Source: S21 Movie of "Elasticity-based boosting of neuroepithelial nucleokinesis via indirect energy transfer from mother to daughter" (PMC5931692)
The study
The authors study how neural progenitor cells in the embryonic mouse cerebral wall move their nuclei along the apicobasal axis during the cell cycle, and whether mechanical properties of the surrounding tissue play a part. They use live imaging, laser ablation, artificial compression and simulation.

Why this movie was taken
It is the control (uncompressed) half of a pair; the other movie shows a cerebral wall squeezed along one axis in a silicone chamber. The tissue is a cerebral wall from an embryonic day 13 H2B-mCherry transgenic mouse, in culture. H2B-mCherry labels nuclei and chromosomes, shown here in white on black. Single panel, en face confocal view: a horizontal optical section 5 µm from the apical surface, so apicobasal movement is perpendicular to the image. Frames are 5 min apart; the printed clock runs from -10 to 55 min. The magenta arrowhead marks the mother cell; cyan and yellow arrowheads mark its two daughters' nuclei. Scale is not stated for the movie.

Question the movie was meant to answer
Without compression, how long after the mother cell's division does each daughter nucleus remain in this plane?

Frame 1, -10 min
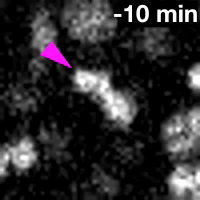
The embryonic cerebral wall is a pseudostratified epithelium: each neural progenitor spans it as a thin cell, and its nucleus travels with the cell cycle. From other work, nuclei move to the apical surface in G2, powered by the cell's own motors and actomyosin, divide there, and the daughters' nuclei then move basally in G1. What drives that departure is less settled: the cell's own machinery, or crowded neighbours that were pushed aside and squeeze or recoil back. This uncompressed wall supplies the normal timing. Because the plane lies 5 µm below the apical surface, a daughter nucleus moving basally should fade out of view rather than slide across it.

The mother cell is in mitosis with its chromosomes condensed: H2B-mCherry is concentrated in a dense, slightly bent bar, much brighter than the diffuse, speckled nuclei nearby, which are probably in interphase. The bar is probably a late prometaphase or metaphase plate seen edge-on, its bend suggesting that alignment is incomplete. If so, the spindle lies roughly parallel to the apical surface, and both daughters should start out in this plane. The dark space flanking the bar is probably the rounded mother's chromatin-free cytoplasm, though unlabelled neighbouring processes would look equally dark. Other bright, compact chromatin at the edges may belong to further dividing cells.

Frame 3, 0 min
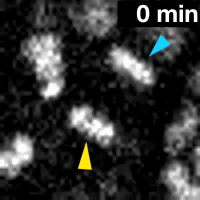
The mother cell has passed through anaphase, giving each daughter a compact chromosome set. The two H2B-mCherry bars lie parallel, and the line between them runs at right angles to the bars, as expected when a spindle pulls sister chromatids apart. The wide gap suggests late anaphase or early telophase; cytokinesis cannot be judged without a membrane marker. Both sets are bright in the plane, so the division is roughly parallel to the apical surface and both daughters start their residence here together.

The step between is harder to read. At -5 min the chromosomes formed a dimmer ring with a dark centre, about equally wide along and across the old plate. A plate or late prometaphase ring seen nearly face-on would look like this, which would mean the spindle tilted and swung back before a rapid anaphase. An early anaphase cut obliquely, its two curved sets still joined at their ends, is also possible. Spindles of human cerebral-organoid progenitors do rotate during mitosis (PMC12179144), so tilting is plausible but not shown.

Beside the pair, a neighbour's bright chromatin has become more prominent, possibly a nucleus arriving apically.

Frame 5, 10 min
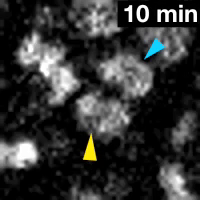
Both daughters are leaving mitosis and rebuilding interphase nuclei, and both are still in this plane at 10 min. By 5 min their compact bars had loosened into broader, speckled bodies. By 10 min these had become larger, lobed nuclei, as expected when chromatin decondenses and new envelopes import protein and swell. Their dimming therefore probably reflects H2B-mCherry spread through a larger volume: a nucleus simply sinking basally would fade without widening like this, though a small axial shift cannot be excluded.

The sister nuclei have also drawn closer, closing roughly a third of their centre-to-centre distance. Anaphase forces have presumably relaxed, letting the nuclei drift back toward the division site, perhaps with neighbours pressing on the pair; neither force is visible here.

The neighbour beside them has resolved into bright, irregular clumps, so it is probably condensing its chromosomes for mitosis rather than simply arriving apically, although overlapping nuclei could look similar.

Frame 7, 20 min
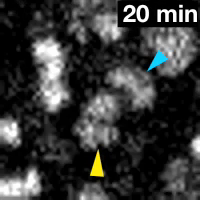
Both daughter nuclei are still in this plane 20 min after division, so basal departure does not follow directly from mitotic exit in this uncompressed wall. The sisters came together until they touched at 15 min, then stopped approaching, and a narrow gap now separates them. Each keeps reshaping: one (yellow arrowhead) has become elongated toward its sister, while the other (cyan arrowhead) has narrowed from a broad body to a dimmer crescent. That narrowing may mean it has begun to leave the plane, but rotation or squeezing by neighbours could also give a thinner section.

Nearby cells are still dividing. The condensing neighbour's chromatin has aligned into a compact bar that swung by roughly 25° between 15 and 20 min, supporting mitosis and probably a plate seen edge-on. At the field's edge, another cell's chromosomes went from a bar to a broad, ring-like array, then to two separated masses, so it has divided. This resembles the mother's sequence, with the same uncertainty over whether the broad array is a tilted plate or an early anaphase seen obliquely.

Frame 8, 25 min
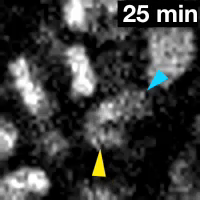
The cyan-marked daughter nucleus is probably starting to leave the plane basally: its H2B-mCherry has faded from a distinct crescent to a faint, grainy patch without the broadening that marked decondensation earlier. It is still detectable at 25 min, while its yellow-marked sister has kept nearly all of its brightness, so the two may leave at different times. The gap between them has closed again as the yellow-marked nucleus bends toward its sister, so contact between the sisters comes and goes with their reshaping.

The neighbouring mother cell has now entered anaphase, confirming that its bar was a metaphase plate. Its chromosomes have separated into two bars either side of the old plate position in under 5 min, with the spindle roughly parallel to the apical surface. One set now lies close to the daughters, while a large nucleus on their other side extends toward the cyan-marked sister. These neighbours may be crowding the pair, but no push is demonstrated here. At the edge, the separated chromosome masses are broadening, probably as they decondense.

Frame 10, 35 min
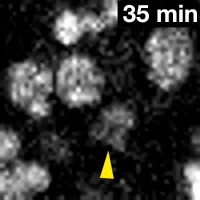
The cyan-marked daughter nucleus has now left this plane, probably basally, while its yellow-marked sister remains, so sister departures are staggered in this uncompressed wall. By 30 min the departing nucleus was only a small, faint patch, and by 35 min its H2B-mCherry was undetectable, giving a residence of 30-35 min. What remained of it lay about half a nuclear length farther from its sister than at 20 min, through uneven fading or some sideways movement, but it shrank away long before it could have crossed the section, as expected for movement mainly along the apicobasal axis. That change also reopened the gap between the sisters. The yellow-marked nucleus held its brightness to 30 min and then dimmed by about a third; it may be starting its own descent, although another faint nucleus nearby dimmed with it, so a slight shift in imaging depth may contribute.

The adjacent pair is exiting mitosis: its bars loosened by 30 min and became large, round, speckled nuclei by 35 min. Their swelling accounts for most of the narrowing between them. It also takes up space beside the older daughters and could crowd them, but no labelled nucleus has filled the vacated site, so displacement by a neighbouring nucleus is not shown.

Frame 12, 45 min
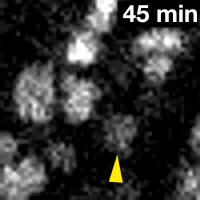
The yellow-marked daughter nucleus is still in this plane at 45 min, at least 10 min longer than its sister. Its H2B-mCherry section has become smaller and more compact but has dimmed little since 35 min, so any descent is slow. It may be sinking gradually, though reshaping could give the same section.

The surrounding progenitors are rearranging. Bright, compact chromatin has come in from the field's edge toward the recently divided pair, and by 40-45 min it forms a dense oblique bar, probably the metaphase plate of another mother cell seen edge-on. The nearer nucleus of the pair has shifted the same way, by more than its sister, and has narrowed and become lobed by 45 min, so this dividing cell may be crowding it. The yellow-marked daughter moved only about as far as other nuclei on its far side, so tissue drift explains its shift without any push being passed along.

The large nucleus on the daughter's other side has contracted into bright, irregular clumps, so it is probably condensing its chromosomes for mitosis. A fainter nucleus near the daughters has wavered in brightness since 25 min, without a sustained rise that would mark an apical arrival.

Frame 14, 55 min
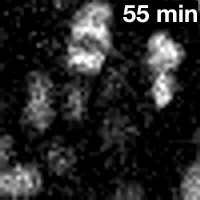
The yellow-marked daughter nucleus has now largely left this plane, probably basally. It was still recognisable but dimmer at 50 min, and only faint, grainy H2B-mCherry without a nuclear outline remains at 55 min. Counting from the separated chromosomes at 0 min, it stayed about 50-55 min, against 30-35 min for its sister, so two nuclei born together in this uncompressed wall departed 15-25 min apart. Several other nuclei also dim in this last interval, so a small depth change may hasten the apparent loss, but others stay bright or brighten, which argues against bleaching.

The adjacent pair, now 30-35 min past anaphase, is narrowing and dimming unequally, the nucleus nearer the yellow-marked daughter fading more. These cells are probably beginning a similarly staggered basal departure.

Meanwhile another mother cell beyond that pair goes on with mitosis: its oblique bar of condensed chromatin at 50 min has become two bright bands facing each other across a dark gap. This is probably early anaphase, though a tilted ring like the first mother's at -5 min could look similar. The large nucleus I read as condensing has become a bright, pinched bar about as long as that first mother's plate, consistent with mitosis though not a clean plate. Its tip now reaches close to where the cyan-marked nucleus was last seen, but only well after that nucleus had gone; the yellow-marked nucleus's site remains unfilled.

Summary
Neural progenitors in this pseudostratified wall divide at the apical surface, and their nuclei then leave basally in G1, freeing apical space. This movie shows that handover without applied compression. The mother cell was in mitosis at -10 min. Its chromosomes formed a ring at -5 min, either a tilted plate or an oblique early anaphase, and two separate H2B-mCherry bars lay in the plane by 0 min. By 10 min the daughters had decondensed their chromatin and rebuilt swollen interphase nuclei, which drew together and touched at 15 min. The cyan-marked nucleus faded from about 20-25 min and was gone at 35 min. Its yellow-marked sister persisted through 50 min and had largely left at 55 min. Neighbours kept cycling: an adjacent cell entered anaphase by 25 min, had round daughter nuclei at 35 min, and these were narrowing and dimming by 55 min, when another cell's plate had probably begun to separate. Departure was therefore delayed and staggered. Motors, crowding and elastic recoil all remain possible drivers; none was measured or perturbed here.

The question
The movie answers this clearly for one division, within its 5 min sampling. Counting from the separated chromosomes at 0 min, the cyan-marked nucleus stayed 30-35 min: faint at 25 and 30 min, absent at 35 min and afterwards. The yellow-marked nucleus stayed about 50-55 min: recognisable at 35, 45 and 50 min, with only faint grain at 55 min. The second endpoint is softer because its fading was gradual, several neighbours dimmed in the same last interval, and the movie ends there. Basal direction is inferred from fading, since no depth is shown. In the paired compressed movie, the cyan-marked nucleus was gone by 25 min and the yellow-marked one had faded steeply by then, so both left earlier; one pair per condition cannot establish typical timing or an effect of compression.

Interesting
1. The sisters left 15-25 min apart, and the adjacent pair also dimmed unequally. In other mouse cerebral walls sister nuclei usually leave one after the other, and the daughter that inherits the basal process moves more directly (PMC4309187). The same inheritance, centrosome age or different local crowding could explain this pair. The stagger is clear here; its cause is a guess. Tracking many pairs in 3D with membrane and centrosome markers would test it.

2. The adjacent cell's plate swung within the plane before anaphase, and the mother and an edge cell passed through broad, ring-like arrays that may be tilted plates. This may be a search for an orientation that keeps both daughters apical. The in-plane swing is fairly sure; the tilts are uncertain, because a single section cannot separate a tilted plate from an oblique early anaphase. Faster 3D imaging of spindle poles, with cortical dynein or LGN perturbed, would test it.

3. No nucleus took the cyan-marked daughter's place as it left; only by 55 min did a condensing neighbour's chromatin reach close to where it was last seen. Neighbouring apical processes may re-expand there first, consistent with recoil rather than nuclear replacement. That no nucleus replaced it at departure is fairly sure; what did fill the space is unknown. Membrane labelling, then ablating neighbouring processes before departure, would test whether they help push.

